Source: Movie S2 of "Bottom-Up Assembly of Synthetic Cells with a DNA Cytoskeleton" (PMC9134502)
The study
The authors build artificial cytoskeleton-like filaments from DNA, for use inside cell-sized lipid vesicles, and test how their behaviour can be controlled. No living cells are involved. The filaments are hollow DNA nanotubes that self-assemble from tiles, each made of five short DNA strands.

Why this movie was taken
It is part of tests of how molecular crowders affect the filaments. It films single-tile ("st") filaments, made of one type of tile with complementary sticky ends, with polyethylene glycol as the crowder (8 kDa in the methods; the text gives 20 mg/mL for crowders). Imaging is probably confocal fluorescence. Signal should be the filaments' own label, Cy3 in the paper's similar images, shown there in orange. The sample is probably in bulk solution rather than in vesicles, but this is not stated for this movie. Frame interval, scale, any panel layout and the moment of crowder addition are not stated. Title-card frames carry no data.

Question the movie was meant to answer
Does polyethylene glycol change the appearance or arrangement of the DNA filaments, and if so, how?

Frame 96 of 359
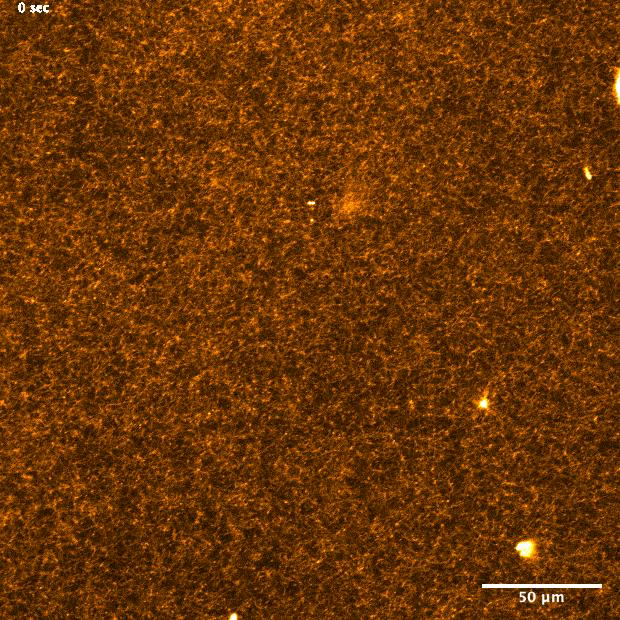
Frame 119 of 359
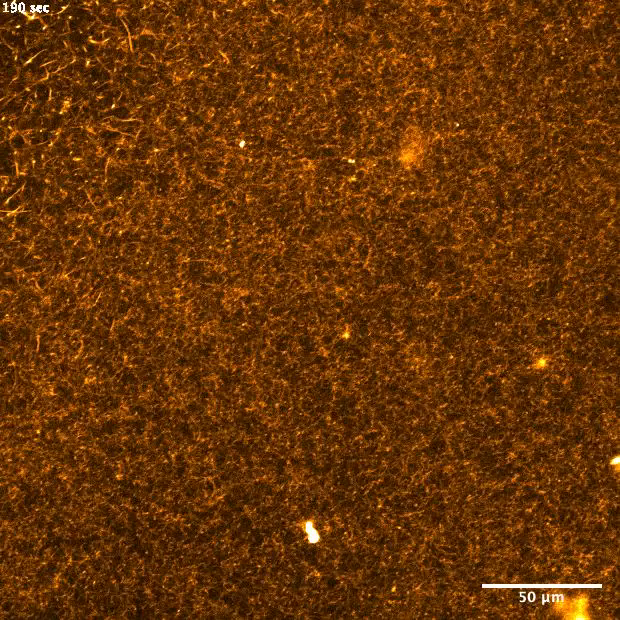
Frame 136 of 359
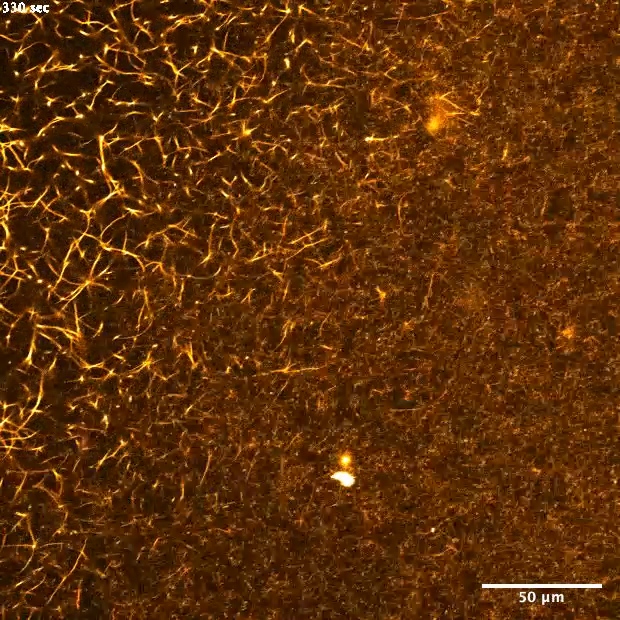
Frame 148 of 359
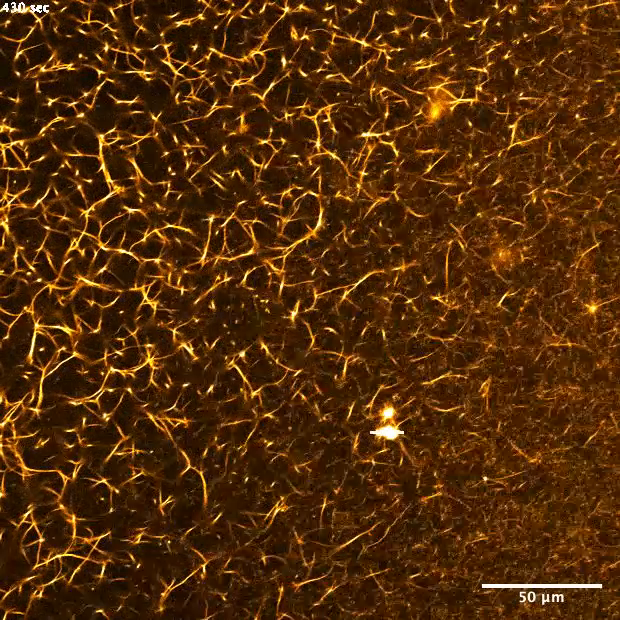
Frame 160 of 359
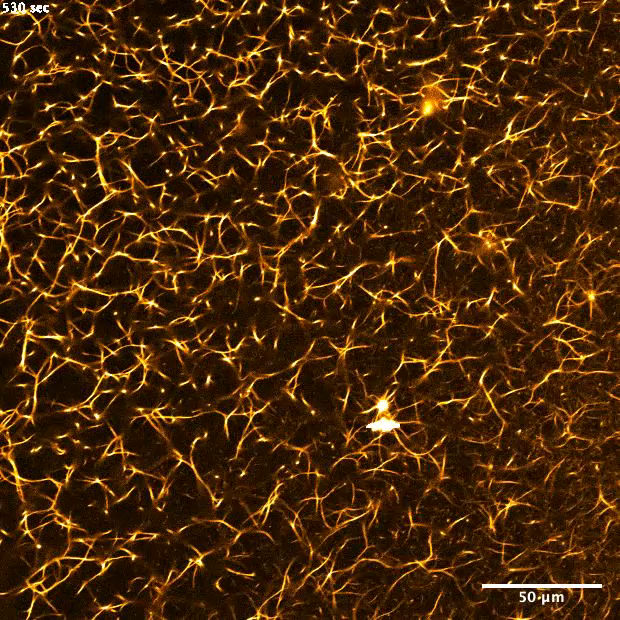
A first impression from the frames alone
Drift stalls, speeds up again ahead of the front, then stops object by object as bundles arrive. The notes describe early flow that simply fades, but the displacements look non-monotonic. By eye from the contact sheets and scale bar, the lone clump moves about 0.3 µm/s at 10–110 sec, about 0.1 µm/s at 150–190 sec, about 0.3 µm/s again at 330–360 sec, and under 0.1 µm/s after 430 sec. The right-hand spot shows the same stall and second rise, while both are still in or near unbundled mesh. The upper-right cloud, reached earlier, nearly stops by 360–410 sec while the lone clump still moves. Inference: the second rise could be flow driven by the incoming crowder gradient (osmotic flow or diffusiophoresis) or by fluid expelled from the forming network. The staggered stops would then mark local gelation. Handling flow or evaporation could also cause the speed changes.

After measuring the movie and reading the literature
Drifting DNA mesh slows, speeds up, then freezes
In one filmed field, a drifting mesh of DNA filaments slowed, sped up again at about the same time wherever it was still unbundled, and then stopped place by place as a front of filament bundling crossed it; what drove the flow is untested.

What cannot be tested comes first: no buffer-only addition, beads, labelled PEG or second field exists, so the source of the flow is unknown. The three other movies opened cannot repeat the finding.

The motion itself is real. All three objects tracked through the event slow to a minimum at 170 s, speed up to second peaks at 290-360 s, and stop. The clump goes from 0.26 to 0.13 to 0.34 µm/s. The mesh around them moves likewise, with correlations of 0.93-0.96 to the object speeds. The second rise appears in 51 of 58 windows that bundle at or after 300 s, but in only 1 of 23 that bundle earlier. Stage drift is excluded: at 345 s all 43 not-yet-bundled windows move faster than every window long behind the front.

The slow-down and second rise do not follow the front. The minimum falls at 150-200 s in 49 of 52 windows, although with less smoothing this is 37 of 56. All 15 windows far ahead of bundling at 325 s had already sped up. Flow runs mostly along the front: more than 45 degrees from the front's direction of advance in 50 of 52 windows, within 30 degrees in none. A similar flow exists before any bundle is visible. These facts favour an unsteady flow larger than the field over diffusiophoresis or fluid expelled at the front. Against this, the rise begins about when bundles enter, and a small across-front component grows. A gradient or network outside the field could contribute.

The stops are staggered and follow bundling order (rho 0.86-0.95 across settings). Half-stop lies within 30 s of onset in 45 of 52 windows at one threshold, but in 3 and 31 of 52 at two others, with lag changing sign. The order is therefore secure and the exact delay is not. Once the smooth sweep is removed, matching is weak (0.06-0.38; 0.21). Gelation is a reasonable inference; sticking to glass is not excluded.

The source paper's Movie 2 caption, Figure 2 and Figures S14-S16 show bundling, length and stiffness, not drift, front or arrest. A gelation front that halts moving material is known in drying droplets (PMC11632657), and depletion bundling is known to stiffen actin (PMC2443286). What is new is the DNA-filament, added-crowder case and the non-monotonic flow before arrest. The practical lesson is modest: the 'within minutes' bundling in this movie includes the time for a front to cross a flowing sample.

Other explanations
1. PEG-gradient flow (diffusiophoresis or diffusio-osmosis), about 0.12. For: timing of the rise with arrival of bundles; particles do move away from PEG (PMC11194826). Against: 0 of 52 windows flow within 30 deg of the front normal; nearest window fastest in 2 of 41 row-times; equal early flow without bundles. A gradient outside the field or at another height is not excluded, and PEG may precede visible bundling.
2. Fluid expelled by, or squeezed past, the growing network, about 0.12. For: speed rises as the moving area shrinks. Against: rise begins with almost no bundles in view and the early phase needs no network. Network outside the field is not excluded.
3. Arrest is only fading flow with coincidental timing, about 0.04. For: weak detrended correlation. Against: 43 of 43 not-yet-bundled windows outrun every window long behind the front at 345 s.
4. Stage, focus, duplicate-frame or clock artefact, below 0.02.
Within the best reading, percolated gel and sticking to glass cannot be separated; filaments do attach to untreated glass with magnesium in another, dilute assay of the paper.

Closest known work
Nearest: PMC11632657 (opened, passages): in drying droplets a gelation front advances while the central pool still flows, then halts. Same: an advancing front stops advected material. New here: DNA nanotubes, depletion bundling by added PEG, and a slow-down and second rise before arrest.
PMC2443286 (opened, passages): depletion by methylcellulose bundles actin and raises elasticity, also below visible bundling; cites the same for PEG. No flow or front in the passages read.
PMC12532283 (opened, passages): polyamines turn DNA nanotubes into networks; no flow arrest in the passages read.
PMC11194826 (opened, passages): particles move away from PEG; no filaments.
PMC9481034, PMC13507995, PMC12545198: seen in search results only.

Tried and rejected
Tracker failed on a removed frame, rerun. The first onset map, corrupted by bright aggregates, gave stop-onset rho only 0.49; masking aggregates and requiring persistent onset gave 0.95. Front speed 1.8 µm/s from the bad map became 1.2 (52 windows) or 1.0 (81 windows). The first minimum search ended at 215 s (235 s), which could force synchrony; widening it to 55-315 s kept SD 14 s, but less pooling raised it to 26 s. The lag between bundling and stopping changes sign with threshold, so no lead or lag is claimed. Slow late drift of the bundled network (about 0.01-0.03 µm/s) not pursued: contraction or stage drift.

